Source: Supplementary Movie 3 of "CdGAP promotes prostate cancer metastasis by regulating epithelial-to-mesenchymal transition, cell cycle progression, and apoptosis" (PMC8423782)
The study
CdGAP (ARHGAP31) is a protein that inactivates the small GTPases Rac1 and Cdc42. The authors lower or raise its level in human prostate cancer cell lines and test movement, invasion, growth and tumour formation.

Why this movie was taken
It is the control in a wound healing assay. 22Rv1 cells (human castration-resistant prostate cancer line) carrying a control shRNA (shControl) were grown overnight on poly-D-lysine in a 96-well plate and scratched with a WoundMaker tool. A separate movie shows the CdGAP-knockdown cells. Single panel, label-free greyscale images from an IncuCyte S3, one every 3 h for 27 h; clock at bottom right (days, hours, minutes). Scale bar 600 µm; field 1.46 x 1.97 mm. The blue tint and yellow lines are overlays, not fluorescence; the paper does not explain them, but they probably mark the original scratch area (blue) and the cell edge detected in each frame (yellow).

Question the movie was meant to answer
How do the control cell edges and the gap between them behave over 27 h after scratching?

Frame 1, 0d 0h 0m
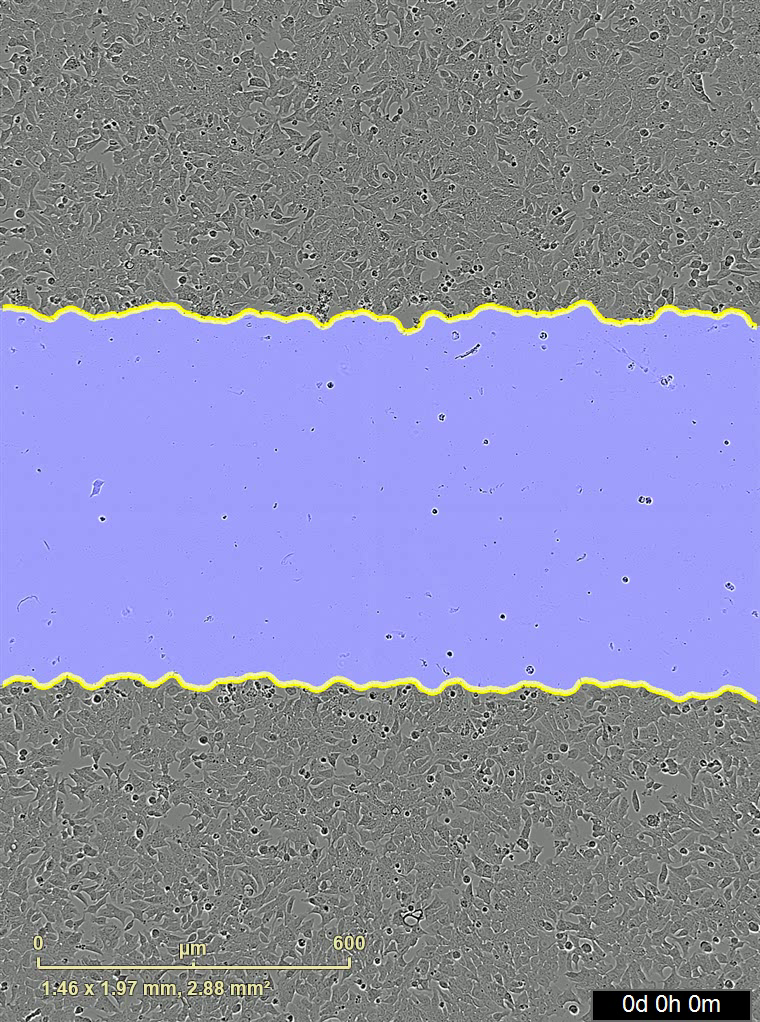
Two sheets of 22Rv1 prostate cancer cells now face each other across a freshly cut strip about 715 µm wide, and each front row has lost its neighbours on one side. The scratch tears away cells and contacts, so survivors at the margin gain free space to enter. In other epithelial and carcinoma cells, such an edge can call on Rac1 and Cdc42 at the front: Rac1 drives branched actin into lamellipodia, Cdc42 helps set polarity, and new adhesions give traction while cell-cell junctions pull followers along. How far each is needed depends on the cell type; in one corneal epithelial line, blocking Cdc42 but not Rac1 slowed scratch closure (PMC3795020). CdGAP switches both GTPases off, so its level could tune this response. These shControl cells should keep their CdGAP, and their advance sets the baseline for the knockdown; division could also help fill the gap over 27 h.

At time zero the cells have not visibly responded. Both margins are nearly straight, with only shallow scallops where the tool tore the sheet. The strip holds scattered round bodies and fragments, probably detached cells and debris, and at least one flat, angular body that is probably a cell left behind still attached. Behind the edges, spread, polygonal to spindle-shaped cells form a dense but incomplete layer with small bare patches, so crowding is not total. Rounded cells among them could be dividing, loosely attached or dying; one frame cannot say which.

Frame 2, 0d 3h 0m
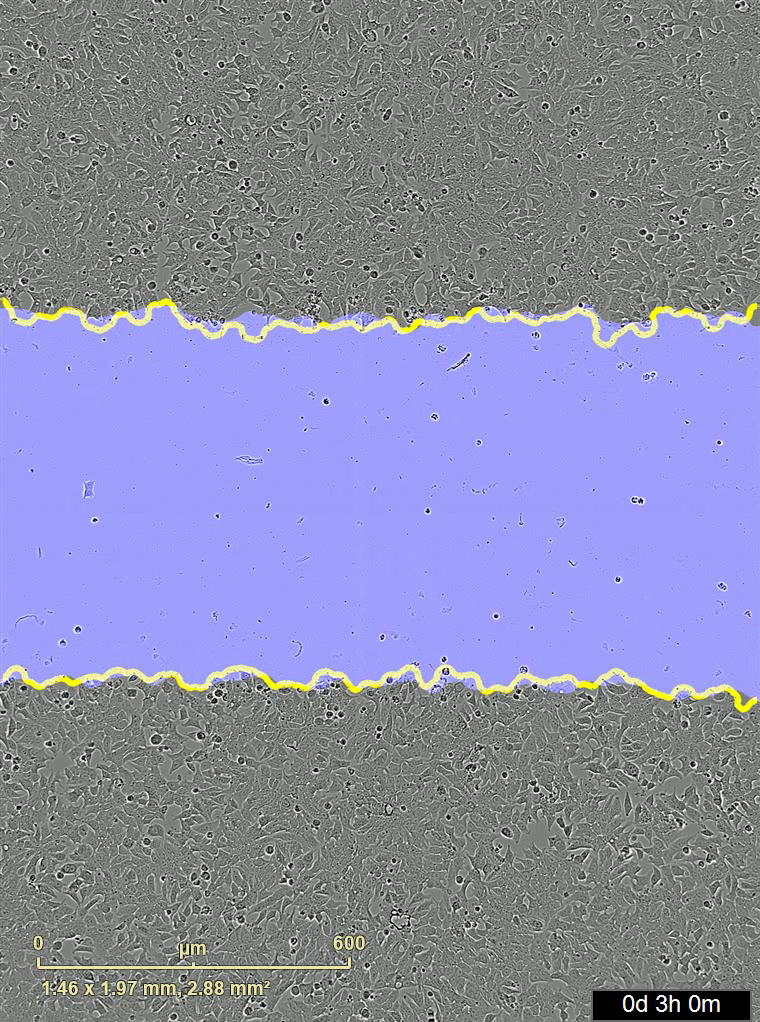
The front-row cells have started to enter the free space, but patchily: some stretches of both margins have moved forward roughly 20–40 µm, about a cell length or less, while others have stayed put. The nearly straight edges have become scalloped, and the gap as a whole has narrowed by only a few percent. At this scale and speed, the first response is probably border cells spreading and pushing out lamellipodia where they lost neighbours, rather than the sheet moving as a body. Cell material now lies beyond the old margin in several bulges, some flat and smooth like thin lamellae. Division could contribute, but I see no clear sign of it at the edge.

The unevenness suggests that cells differ in how soon they polarise or how well they survived the tearing. At the lower margin, a rounded body now touching the front exaggerates one bulge. The round bodies further out remain unspread, so they are not seeding the gap.

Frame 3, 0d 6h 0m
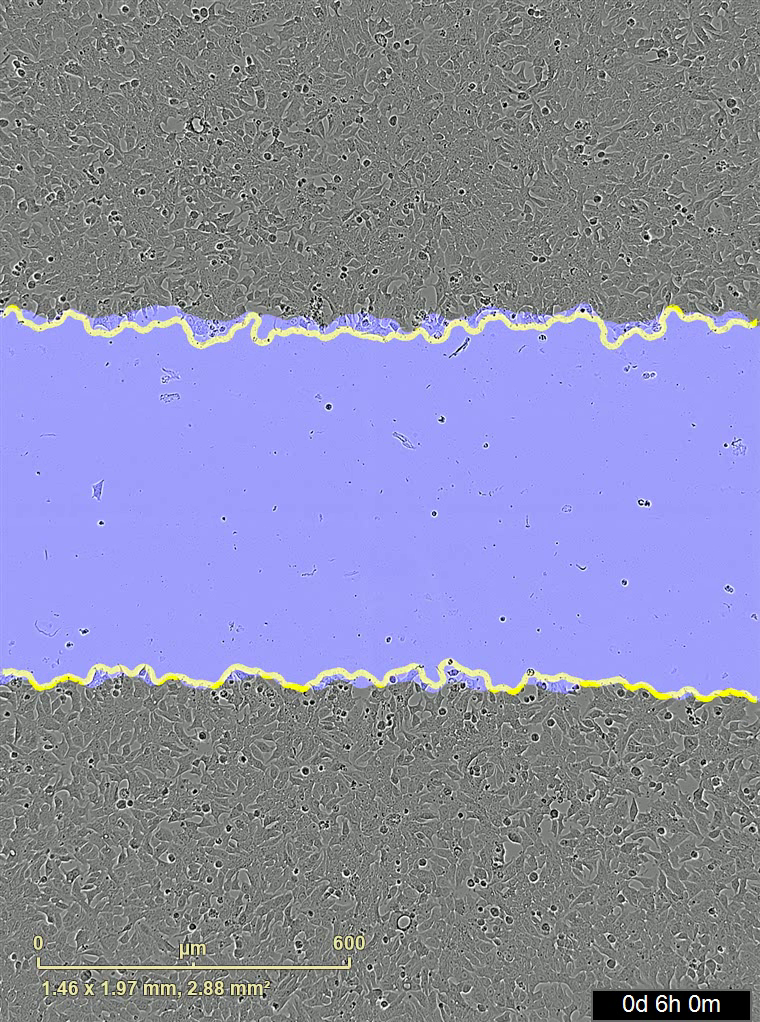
The front cells are still entering the gap slowly and unevenly. The gap narrowed by perhaps another 10–20 µm on average, leaving it about 680 µm wide, so each front gained only a few µm per hour. That is well under a cell length, more like local spreading and crawling than a sheet streaming forward.

Part of the gain came from laggards: in the upper margin, one stretch set back at 3 h has moved forward about 30–40 µm, while the large bulge further along barely advanced. Cell bodies with visible outlines now fill several bulges beyond the old margin, so some border cells have probably moved in behind their first protrusions. The lower front gained one new stretch, but a shallow bulge elsewhere flattened, which suggests that weakly anchored protrusions can retract.

No clear leader cell or finger of followers has formed. Whether division adds to the advance cannot be told from frames 3 h apart.

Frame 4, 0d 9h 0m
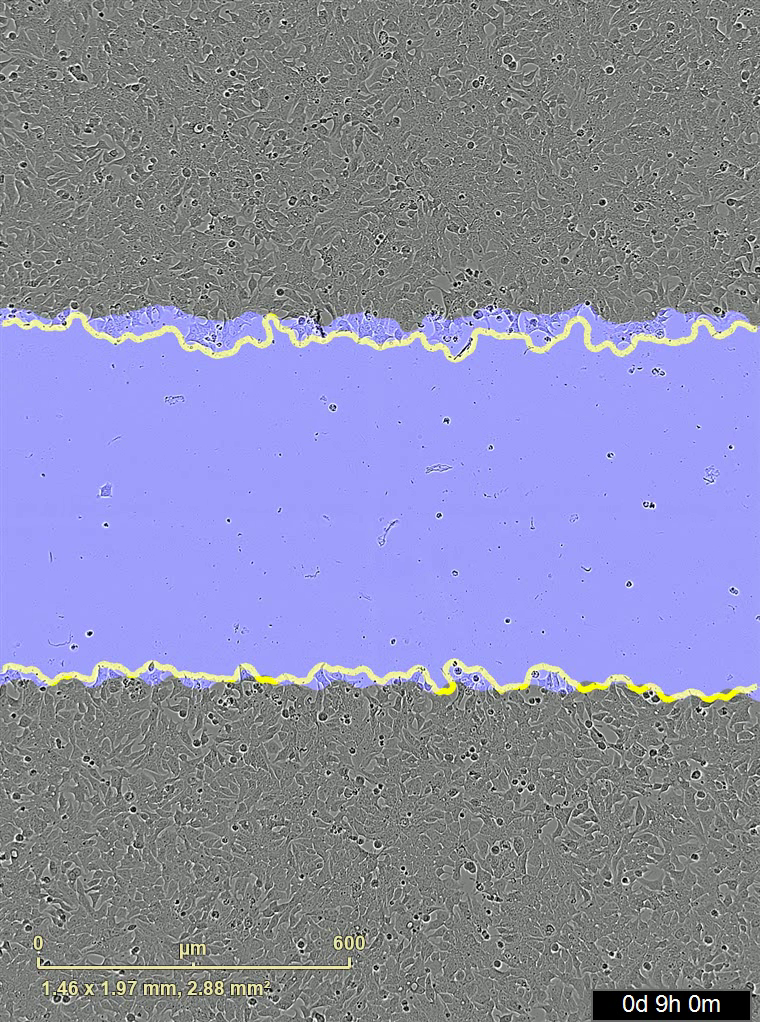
The front cells keep advancing at a similar slow pace, taking roughly another 20 µm off the gap and leaving it about 660 µm wide, but the two sides are now diverging. In the upper front, stretches that were set back at 6 h have moved forward about 40–50 µm, so its bulges are broadening into a more continuous band. Several cell bodies, still touching one another, lie beyond the old margin there. Border cells are therefore moving in rather than only stretching, probably by Rac-driven lamellipodia with junctions keeping neighbours together.

The lower front gained less: some of its margin still sits near the original cut, a notch beside one protruding cluster persists, and one broad bulge has shrunk to a narrow, pointed cell. Protrusion there seems partly offset by retraction, perhaps from weaker adhesion or tearing damage. One apparent upper bulge is exaggerated by a debris fragment now touching the edge. Division remains unresolved.

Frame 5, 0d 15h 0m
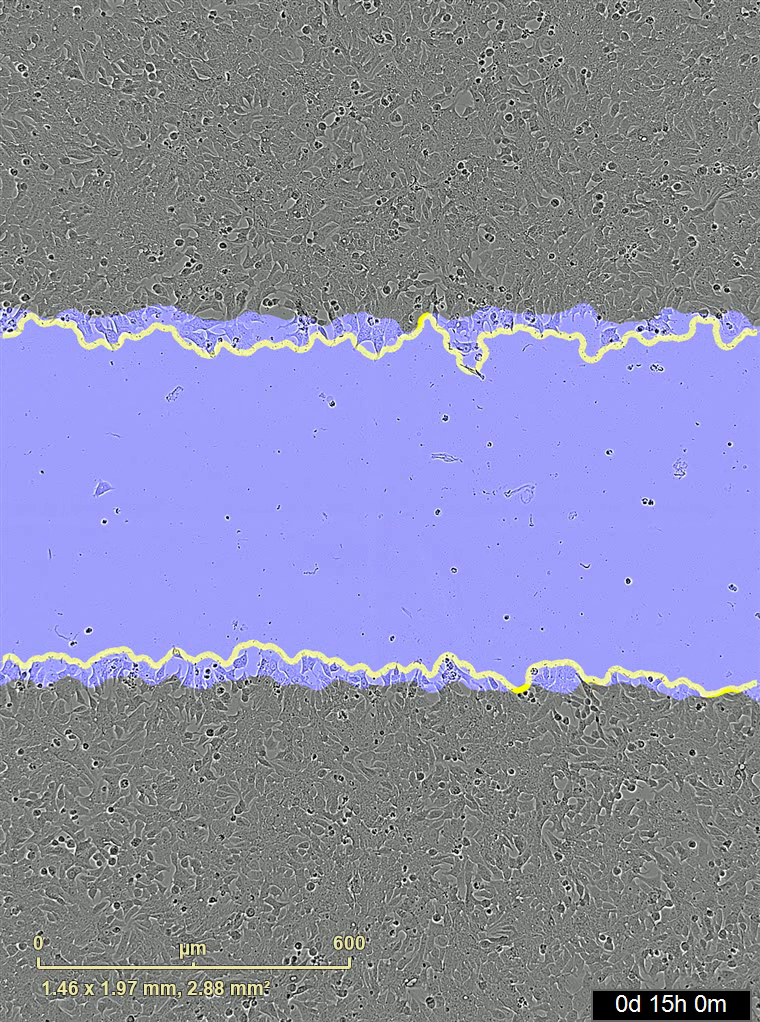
The lagging lower front has now caught up, so its earlier stall looks more like delayed or uneven entry than lasting weakness or poor adhesion. Most of that margin has advanced, on average about 17 µm, and the notch beside the protruding cluster has filled with cells, many spread or tapering into the gap while touching neighbours. Two short stretches still sit at the original cut.

The upper front gained less, roughly 10 µm, because gains were partly offset by losses. The outlined edge has closed over two indentations by about 40–60 µm, but smooth, probably bare or thinly covered patches remain inside them, so cells seem to be reaching around or across the space rather than packing it. A stretch between bulges retracted to the old margin, probably as its protrusion lost grip or neighbours pulled it back. Beside it, a narrow cell cluster advanced, with a debris fragment at its tip that has turned and probably moved with it and exaggerates its reach.

The gap is now about 630 µm. It lost about 26 µm in six hours, against about 22 µm in the three hours before, so closure has if anything slowed. Rounded bodies inside it remain unspread, and division is still unresolved.

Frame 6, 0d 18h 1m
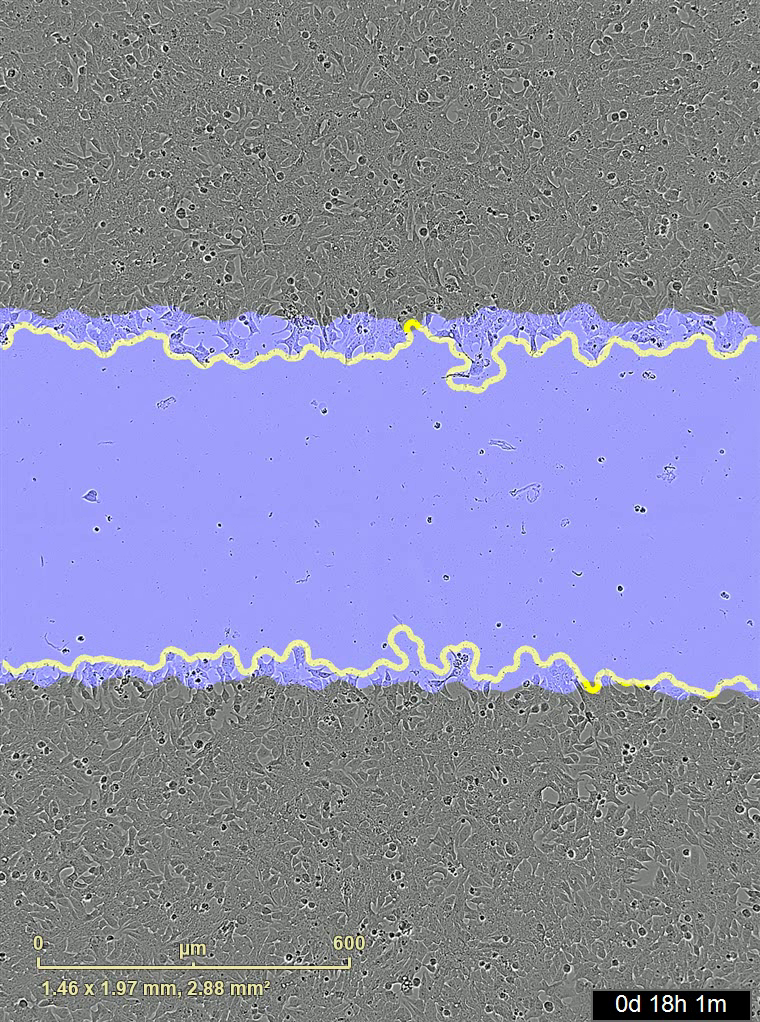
The lower front gains more again, though part of that gain is not cells: once a shift of about 15 µm of the whole image is discounted, its outline moved about 15 µm on average and the upper one about 6 µm. The outlined gap is about 610 µm, so closure remains slow.

The lower margin has broken into narrower bulges, several around single tapering cells. A broad bulge collapsed by about 40 µm while its neighbours advanced, so protrusion and retraction still alternate locally. A stretch previously stuck at the cut is now enclosed by the outline, but little cell material lies there beyond one pointed cell and a rounded body. The longest projection on this side reaches a stationary fragment and shows no clear cell body either, so I would not call it a leader cell.

In the upper front, the narrow cluster moved about 20 µm further. A cell carrying rounded bodies has spread at its tip, and the debris touching it has turned, probably tugged by that cell. Elsewhere along this front, star-shaped cells stay linked across bare spaces, suggesting that spreading and loose contacts, more than a compact sheet, carry parts of this edge.

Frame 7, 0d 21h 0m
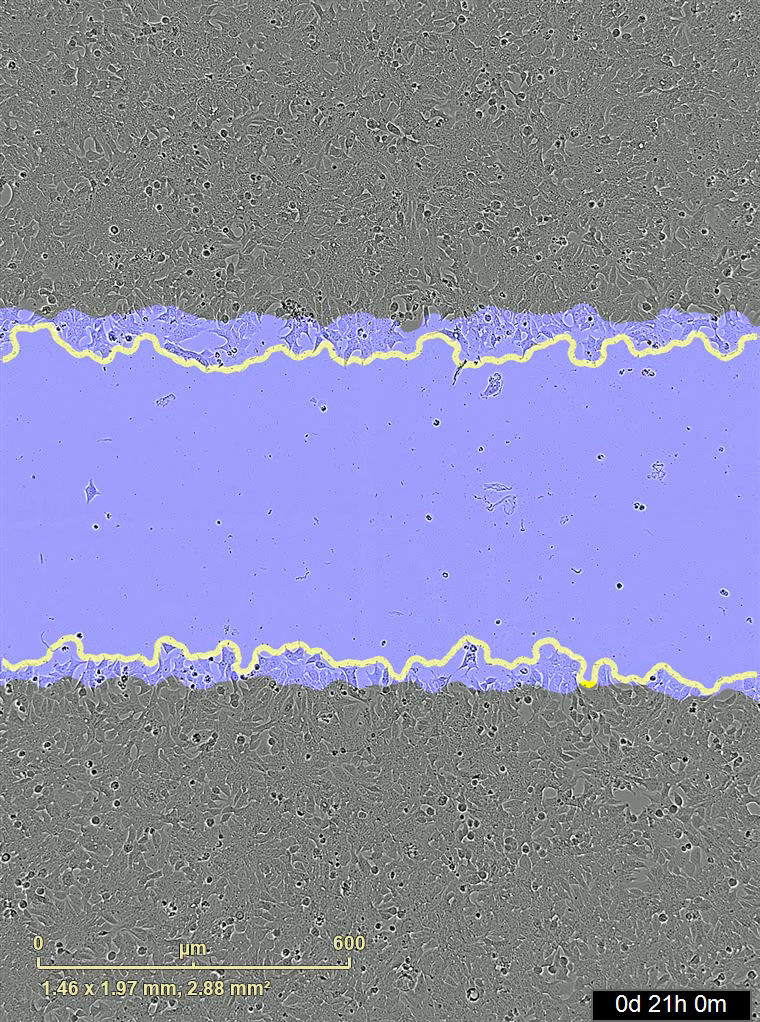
Border cells on both sides are still creeping forward slowly, taking only about 10–20 µm more off the gap, now roughly 595 µm. Much of the activity is rearrangement. In the upper front, neighbours on one side have caught up with the narrow cluster, which has lost its reach and become part of a broader bulge. The debris has swung round but still touches the edge. The spread cell that sat at the cluster's tip is no longer there, and a textured object of similar size, with a rounded body at one end as that cell had, now lies about 45 µm further into the gap. The tip cell has therefore probably detached, though textured debris also drifts through this gap and one frame cannot exclude it. Elsewhere, an elongated cell bridges bare space, so the outlined edge overstates coverage.

In the lower front, the longest projection has gone, supporting the view that it was mostly a fragment. Nearby, a tapering cell carrying rounded bodies reaches slightly further out, and a cell group beside it has broadened.

Far from either front, an isolated cell that was left in the gap by the scratch has changed from a compact to a star shape without moving more than a few µm. It has been flat and angular since the start, so it is reshaping its attachments rather than spreading for the first time. It is too small a contribution to affect closure.

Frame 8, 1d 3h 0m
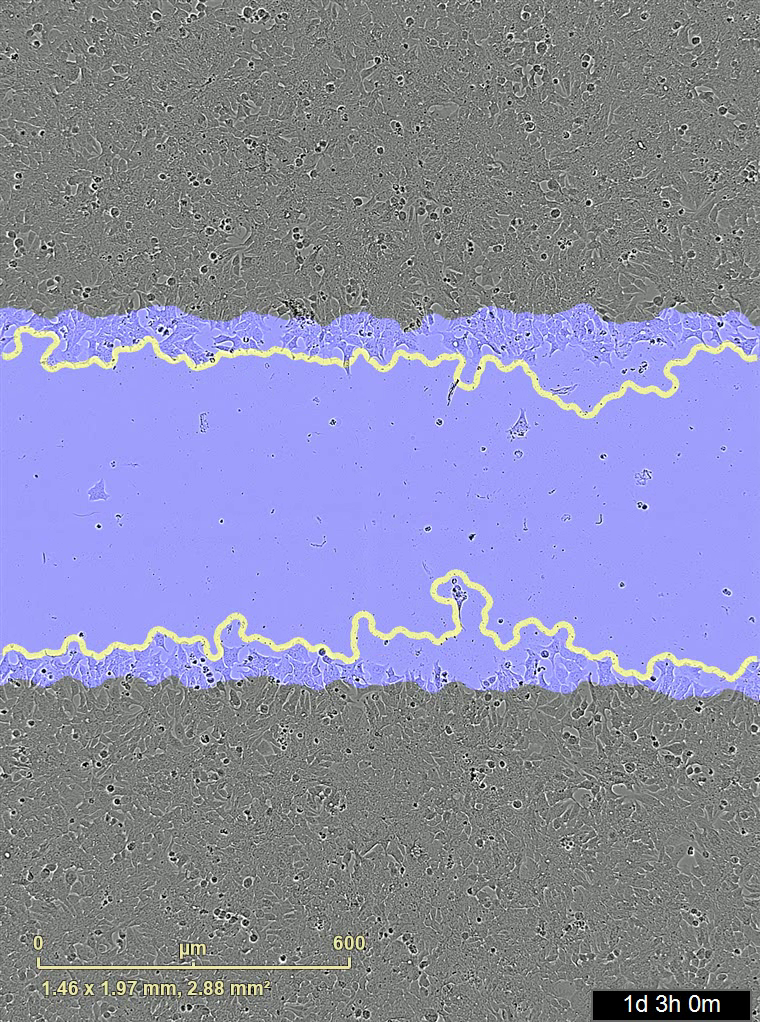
At 27 h, single cells are leaving the fronts faster than the sheets advance. The lower tapering cell carrying rounded bodies has crawled roughly 120 µm into the gap in six hours, about 20 µm per hour, and bare space now separates its thin tail from the neighbours. No followers came with it, so it is a breakaway cell, not a leader.

The textured object ahead of the upper front now looks like a spread cell, with a tail pointing back toward that front. It moved about 90 µm while nearby round bodies stayed put, favouring a detached tip cell over drifting debris. Both probably protrude ahead through Rac-driven actin and drag the rear after weak junctions gave way.

The sheets themselves gained little. The outlined gap is about 540 µm, but the largest new upper bulge encloses mostly bare space and debris, and much of the lower gain is empty too. The true gap is probably nearer 570 µm, so the sheets took only about 25 µm off it in these six hours and the controls closed only about a fifth of the wound. Division remains unresolved.

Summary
Scratching removed neighbours from two 22Rv1 sheets, giving the border cells free space. In other cells such an edge can activate Rac1 and Cdc42, which support lamellipodia and polarity. CdGAP switches both off, but it can also disrupt E-cadherin junctions when overexpressed in keratinocytes (PMC5569031), so its level could push movement either way. No molecule is visible here, so that link stays inferred.

At 0 h the fronts were nearly straight and about 715 µm apart. By 3–6 h some border cells had spread into the gap and others had not (about 680 µm at 6 h). By 15 h spread cells, still touching neighbours, lay beyond both cuts, and a lagging lower front had caught up (630 µm). At 18 h protrusions were advancing and collapsing locally, and loosely linked, star-shaped cells carried parts of the upper edge (610 µm). By 21 h each outlined front had advanced about 60 µm, and one tip cell had probably left the upper front. By 27 h one cell had clearly broken away from the lower front. The outlined gap was about 540 µm, but nearer 570 µm without enclosed bare space. Each sheet therefore advanced only about 2–3 µm per hour.

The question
Control edges advance slowly and unevenly from both sides, and the gap keeps narrowing without closing. By 27 h about a fifth is filled (a quarter by the outline), with no sustained leader-and-follower fingers. Compare 0, 6, 15 and 27 h; the retained original-scratch area shows the invaded bands, but it stays fixed while the sample shifts by up to about 17 µm, so it flatters the upper front and shortchanges the lower one. The movie answers the descriptive question clearly for this one field, although the outline overstates coverage, most of all at 27 h around debris and the breakaway cell. It only partly explains the mechanism: spreading and crawling are visible, but division is unresolved. By outline, the companion knockdown field narrows less (about 745 to 650 µm), but it also starts with more bare patches; one field each cannot show what CdGAP does without replicate wells and GTPase measurements.

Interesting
1. Single cells outran their sheets. The lower breakaway cell covered roughly 120 µm in the last 6 h, several times the front's speed, and the probable upper one about 90 µm. Weak junctions may let motile cells escape. I am fairly sure of the lower cell, less of the upper. Test: 10-minute imaging with E-cadherin and membrane labels, then strengthen or weaken junctions.

2. An isolated cell in the gap stayed within about 15 µm of its place for 27 h while changing shape: angular at 0 h, compact at 18 h, star-shaped at 21 h, broader and flatter at 27 h. Free space alone may not drive travel; damage or lost polarity cues could hold it. Shape change is fairly sure, the cause a guess. Test: viability dye, and track sparsely plated cells.

3. Bare patches behind the fronts at 0 h mostly shrank or closed within the first 9 h, while the fronts were still close to the cut. Spreading or division there may compete with gap filling. Moderately sure, because texture hides cell borders. Test: nuclear tracking with and without a division blocker.

